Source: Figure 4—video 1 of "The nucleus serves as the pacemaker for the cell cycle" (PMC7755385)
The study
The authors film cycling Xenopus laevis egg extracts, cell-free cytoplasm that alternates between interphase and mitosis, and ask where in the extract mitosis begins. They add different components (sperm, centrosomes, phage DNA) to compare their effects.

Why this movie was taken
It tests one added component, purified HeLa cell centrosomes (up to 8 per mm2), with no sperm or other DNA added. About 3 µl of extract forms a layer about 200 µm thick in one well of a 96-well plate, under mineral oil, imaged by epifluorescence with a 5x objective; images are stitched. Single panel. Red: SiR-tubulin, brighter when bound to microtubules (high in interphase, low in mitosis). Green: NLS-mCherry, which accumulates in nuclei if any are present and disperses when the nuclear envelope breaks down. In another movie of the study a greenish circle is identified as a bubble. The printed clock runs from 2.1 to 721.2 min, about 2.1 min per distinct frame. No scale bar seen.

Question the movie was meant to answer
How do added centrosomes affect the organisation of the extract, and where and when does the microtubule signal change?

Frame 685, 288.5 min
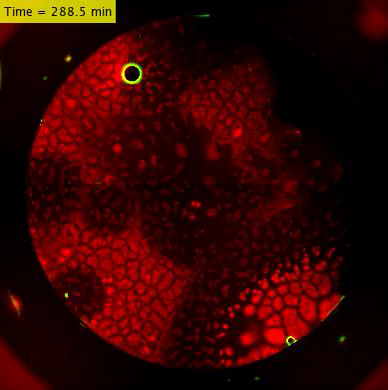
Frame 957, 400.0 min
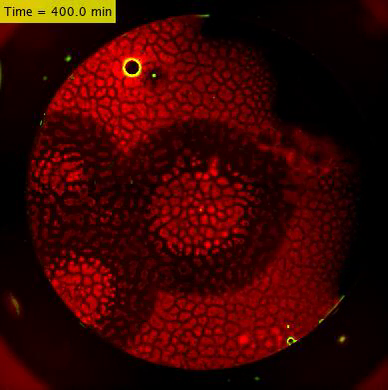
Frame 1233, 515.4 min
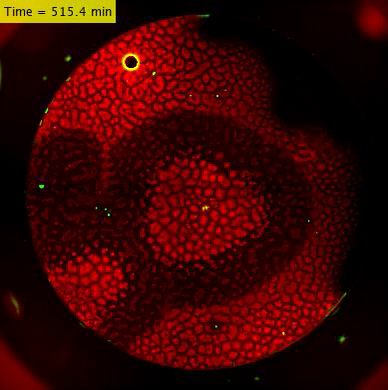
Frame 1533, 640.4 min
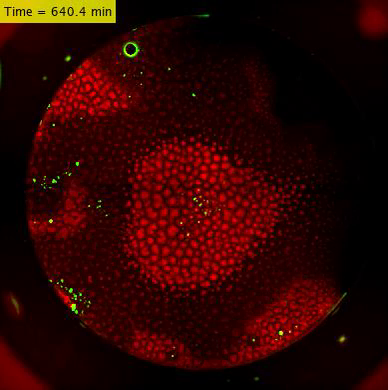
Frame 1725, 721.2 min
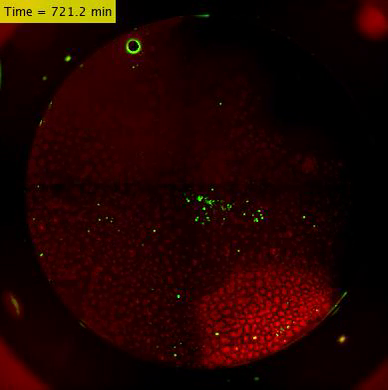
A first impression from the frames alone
Nucleus-like bodies appear without added DNA, multiply over many cycles and spread across neighbouring asters. Seen: the centre goes from one or a few NLS-mCherry dots at 350.0 min to a cluster of tens by 658.3 min, and the lower left also becomes a cluster. The dots brighten in interphase, mostly disperse at mitosis and return in regrown asters. Established: Xenopus egg extract can build nuclei on almost any DNA, and NLS cargo accumulation needs an intact envelope. Inference: trace DNA, perhaps from the HeLa centrosome preparation, is being replicated and separated into neighbouring asters, a cell-like proliferation in cytoplasm that received no deliberate DNA. Annulate-lamellae-like or DNA-free import-competent bodies remain possible.

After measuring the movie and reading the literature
Stray nuclei multiply in DNA-free frog egg extract
In one well of frog egg cytoplasm given only centrosomes, a few unplanned nuclei appear, vanish at each mitosis and return in larger numbers; the paper already reports this, counts it in this same well and suppresses it with a DNA-replication inhibitor.

What cannot be tested comes first: no DNA dye, EdU or DNase treatment exists for these bodies, and there is no second movie with centrosomes alone. DNA content and its species are inferred.

The observation is real in 2 of 2 clusters of this one well. NLS-mCherry bodies at the centre rise from a few to 49 per cycle and fall to 0-1 in 9 of 9 mitoses; the lower left rises from about 5 to about 30, unevenly, and then levels off. From one cycle to the next 83-100% of bodies are refound within 4 px, in 10 of 10 cycle pairs, against 29-52% by chance. A central body is already there at 308 min, before the stated start. Debris would not vanish and return with the cell cycle; bodies that load an import cargo and release it at mitosis are most simply nuclei.

Of 4 other movies opened, 2 repeat the pattern, both with lambda DNA added on purpose. Two show no such clusters: centrosomes plus aphidicolin, and nothing added. These negatives are weaker than I first wrote. Raw green-object counts also rise in the aphidicolin movie, and a local emptying test does not separate it from the main movie, 13 of 17 tiles against 9 of 10. Seen close up its objects are edge and seam specks and faint speckle, some still visible within the mitotic band. The nothing-added well stops cycling near 500 min. The case for replication therefore rests on the paper's own dose series, not on my counts.

The paper reports the finding outright. Nuclei sometimes appeared in centrosome-supplemented extracts without sperm chromatin, replicated, and were inhibited by aphidicolin in a dose-dependent way; egg DNA or HeLa DNA is proposed. Figure 4C is this well, 4D counts its nuclei up to cycle 10, 4E gives the aphidicolin series, and 4L shows no nuclear sources under the drug. Figure 3C and its text add that nuclei also arise late in some extracts with nothing added, presumably from egg DNA. That weakens the first reader's preference for the HeLa preparation, though it does not exclude it here.

'Cell-like proliferation' overstates it. The compartments and centrosomes already fill the well, and the paper finds that phage-DNA nuclei replicate where compartments generally do not divide. What remains unplotted is the behaviour after cycle 10, where one of two clusters levels off, with ordinary explanations available. The finding is right in substance, already published by the authors, and scores low.

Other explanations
(1) DNA-free annulate-lamellae-like import bodies, about 4%: against, suppression by a DNA polymerase inhibitor in the paper; for, no DNA stain exists. (2) Debris, bubbles or NLS-mCherry aggregates, about 1%: against, near-zero counts in 9 of 9 central troughs. (3) Existing nuclei only brightening above threshold, about 1% as sole cause: a part of the early rise, but the cluster widens and more bodies are visible, and the tile result holds at three thresholds. (4) New dots arriving by flow, about 1%: against, 83-100% refound in place in 10 of 10 cycle pairs; this shows old dots stay, and does not exclude that some added ones arrived.

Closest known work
PMC7755385 (source, opened): same observation, same well, same explanation, with an aphidicolin test; stops at cycle 10. Nothing of biological substance is left as new. PMC7314552 (Nolet 2020, passages opened): nuclei as pacemakers with added sperm; no adventitious nuclei in the passages read. PMC5922972 (droplet oscillator, 2018, passages opened): without sperm chromatin no nuclei formed; no added centrosomes, and small droplets. Forbes 1983 and Cheng and Ferrell 2019 are cited by the source and were not opened.

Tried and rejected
My first report used whole-field count variation (0.16 with aphidicolin, 0.43 in the main movie) as proof that aphidicolin dots do not cycle. I withdraw that: travelling waves put different parts of the well in different phases and blur such a measure. The local version did not discriminate. I also withdraw that the no-addition control argues for the centrosomes as DNA source, since Fig. 3C shows nuclei there in other experiments. That movie gives no tile with 4 or more dots at thresholds 50 and 70, but 2 tiles at 35, and it stops cycling near 500 min, so it is weak late. The first segmentation run printed nothing and was rerun. Intensities were not compared between movies because display scaling differs.

